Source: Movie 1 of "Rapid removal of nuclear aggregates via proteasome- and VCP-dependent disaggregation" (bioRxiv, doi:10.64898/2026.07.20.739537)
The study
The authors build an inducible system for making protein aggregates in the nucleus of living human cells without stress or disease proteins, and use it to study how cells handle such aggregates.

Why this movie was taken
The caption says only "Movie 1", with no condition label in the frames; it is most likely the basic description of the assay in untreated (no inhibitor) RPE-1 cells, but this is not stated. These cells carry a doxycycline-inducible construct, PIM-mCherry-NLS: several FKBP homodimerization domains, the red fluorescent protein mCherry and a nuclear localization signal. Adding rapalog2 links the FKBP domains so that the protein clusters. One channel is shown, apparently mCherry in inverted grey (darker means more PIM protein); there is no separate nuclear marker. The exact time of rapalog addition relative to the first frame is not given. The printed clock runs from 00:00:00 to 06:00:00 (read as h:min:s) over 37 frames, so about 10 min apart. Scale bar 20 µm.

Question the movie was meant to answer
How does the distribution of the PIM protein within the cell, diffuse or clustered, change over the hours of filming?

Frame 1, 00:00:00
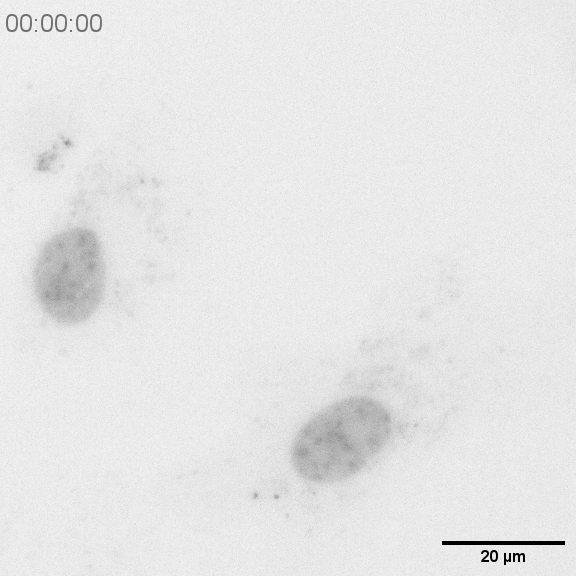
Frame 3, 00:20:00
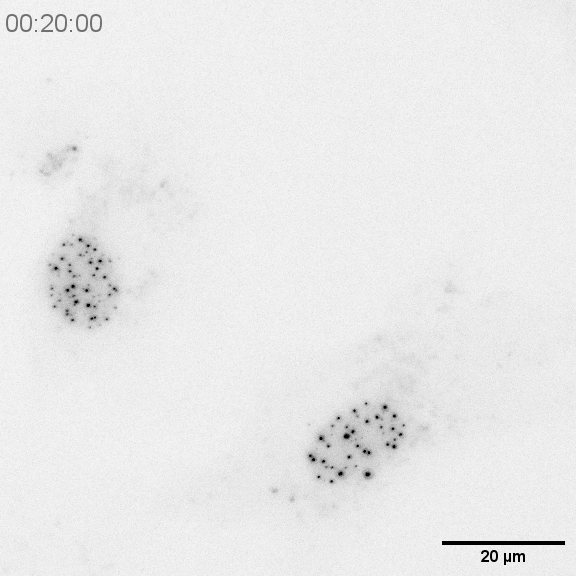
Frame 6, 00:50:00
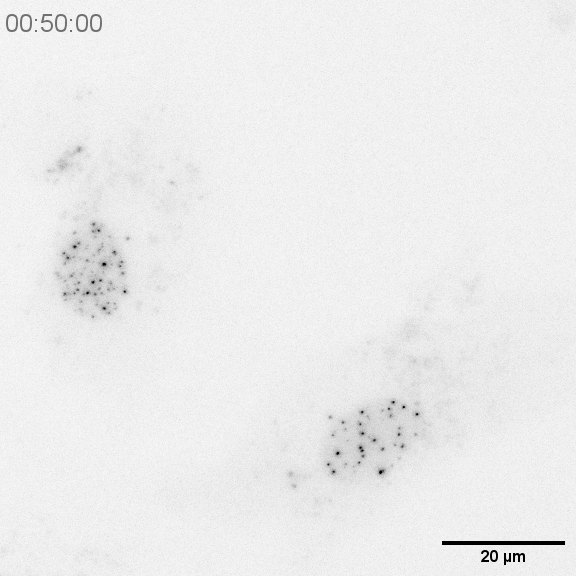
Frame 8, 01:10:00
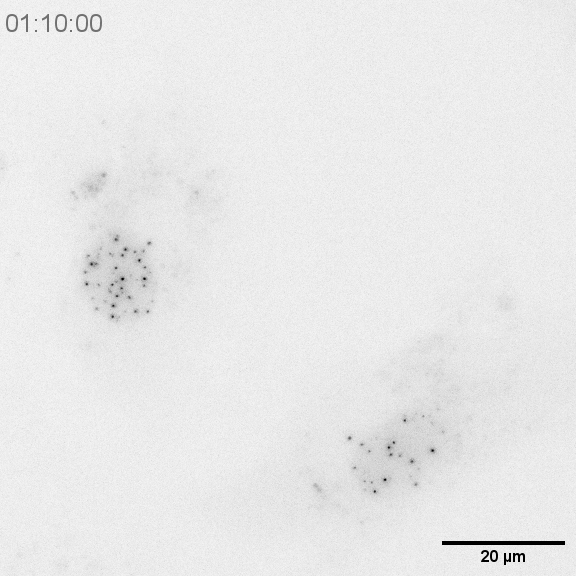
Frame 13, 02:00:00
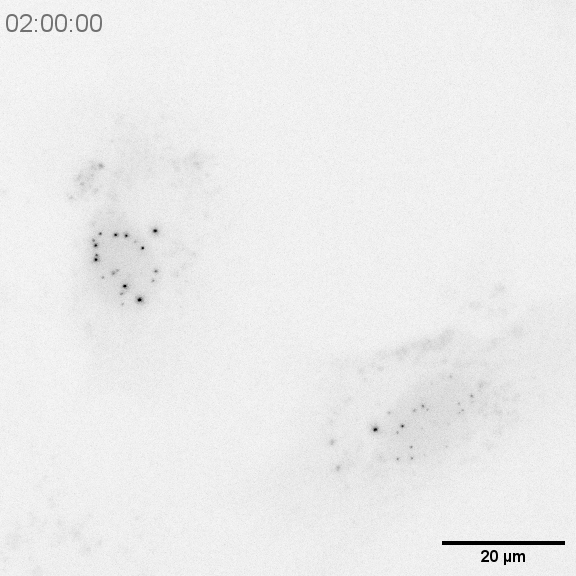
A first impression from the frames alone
An NLS-bearing aggregate that starts wholly nuclear ends mostly cytoplasmic, in cells that do not divide. Seen: PIM fills both nuclei at 00:00 with an almost empty cytoplasm. It forms dozens of nuclear foci by 00:10. By 06:00 it lies in one large juxtanuclear body plus many cytoplasmic specks, and neither main cell rounds up or divides. Known: clusters this large should not pass nuclear pores, and an NLS should keep soluble PIM nuclear. Inference: either nuclear clusters are exported (disassembly and export, envelope budding or local rupture), or they are cleared while new PIM is crosslinked in the cytoplasm before import. No crossing is seen, so the route is open. Active expulsion of nuclear aggregates in interphase would be an important finding.

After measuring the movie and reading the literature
Nuclear protein clumps dissolve and reform outside nucleus
In both filmed cells, protein clumps made inside the nucleus mostly vanish over about two hours while clumps appear outside it without cell division, which is the main result of the source paper; in both, the largest outside clump starts as a faint spot beside the nucleus by 30 minutes and grows for hours.

The movie alone cannot say how the protein gets out: it has no export or synthesis block and no nuclear marker. What it shows is real in 2 of 2 cells. Both nuclei begin filled with PIM protein, form about 36-41 countable foci by ten minutes, and lose most over the next two hours, while nuclear haze falls from 49 grey levels to about 20. Bodies appear outside: the left cell ends with about 100 detected spots, some 70 off the nucleus; the right has one dominant body and fewer specks. Neither cell divides. Drift, a field jump and clipping do not explain nuclear dimming beside cytoplasmic brightening.

The first reader left export and new synthesis open. In the left cell total signal falls, then rises after two hours, so new or maturing protein may contribute. The paper supports export: blocking CRM1 leaves 6% of cells with cytosolic aggregates, and aggregates still form when synthesis is stopped, though that figure carries no count. Single nuclear aggregates fade in place. Yet cells whose nuclear aggregates are preserved by proteasome or VCP inhibition also form cytosolic ones, so part of the exported pool may never have been clustered. The paper's headline is disaggregation, export and re-clustering. Expulsion of whole clusters has no support here, but the small specks were not traced one by one.

One detail adds to this. In 2 of 2 cells the largest cytosolic body is already a faint spot about two micrometres outside the rim at 30 minutes, when the nucleus is still full of clusters, and it brightens about six-fold by 1:50. So these two bodies were not visible nuclear clusters that crossed. Whether they grow by fine accretion or by taking up small specks is undecided: each gain is about one speck, and neighbours touch them. The left cell later has a second large body away from the nucleus, so a unique site is not shown. A centrosomal site is a guess, based on aggresomes in this cell type after proteasome inhibition.

Perinuclear, aggresome-like PIM bodies were already reported for cytosolic PIMs. What is left is the early start from nuclear PIM, in two cells, which the source text I read does not describe. A centrosome marker with z-stacks, with and without leptomycin B or nocodazole, would decide it. The reported finding is the source paper's own, so I score it low.

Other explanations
1. Export of never-clustered soluble PIM, caught in the cytosol by rapalog. For: bodies begin at 0:30 while nuclear clusters are near maximum; soluble PIM shuttles (Fig. 3D); MG132 and NMS cells still form cytosolic bodies. Against: nuclear clusters do dissolve, and later growth tracks this. As source of the earliest bodies 0.5; as main source overall 0.2.

2. Nuclear clearance plus new synthesis. For: left-cell total rises after 2 h. Against: cycloheximide, washout and leptomycin results. Main source 0.1; contributor to late left-cell specks 0.4.

3. Expulsion of intact visible clusters. For: bodies lie near the envelope, frames are 10 min apart. Against: in 2 of 2 cells the largest body starts outside and fainter than nuclear foci; the many smaller specks were not individually traced. Main route 0.04.

4. Focus loss. Against: haze also falls and spots appear far from the nucleus. 0.02.

5. Mitosis. Against: none seen in 2 of 2 cells. Below 0.01.

6. Bleaching or display scaling. Against: external bodies brighten as nuclear ones dim. Below 0.01.

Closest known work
Nearest: source preprint 10.64898/2026.07.20.739537 (opened): same cells, same finding. Left over: when and where the largest cytosolic body begins (2 of 2 cells).

PMC6185936, Janssen 2018 (opened passages): cytosolic PIMs accumulate perinuclearly; in 3% of cells they merged into larger perinuclear clusters and 27% showed combined behaviour; called aggresome-like. Same module, but starting in cytosol. This makes a large perinuclear PIM body ordinary; only its early start from nuclear PIM is left.

PMC9033585, Prosser 2022 (opened passages): aggresomes at the centrosome in RPE-1 after proteasome inhibition. Same cell type; here no inhibitor is known to be present and no centrosome marker exists.

PMC8520732 (opened passages) and PMC12431860 (opened passages): autophagy and fragmentation of cytosolic PIMs; no nuclear source in those passages.

Abstract only: PMC6322900 (polyQ aggresomes assemble mainly by diffusion), PMC13081914 (export modulates TDP-43 phase and aggregation), PMC11257039 (VCP activation clears TDP-43 aggregates).

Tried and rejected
Automatic backward tracking jumped to nuclear foci before frame 11 (left) and frame 8 (right); replaced by hand-seeded positions refined to local maxima and rechecked with an unseeded search for external spots, which found the same bodies at 0:30 onward. First background was too high, inflating totals; replaced by local patches. Late nuclear masks collapse onto bright bodies and were not used. "One site per cell" was rejected for the left cell because of a second large body. "Growth without merging" was withdrawn: gains match one speck per frame and neighbours touch the bodies. Close intensity matching of the two cells was dropped as evidence because of clipping. A third cell at upper right has a bright body but is cut off, so not counted. Checks ended in an indexing error on the scale bar; corrected in a check.

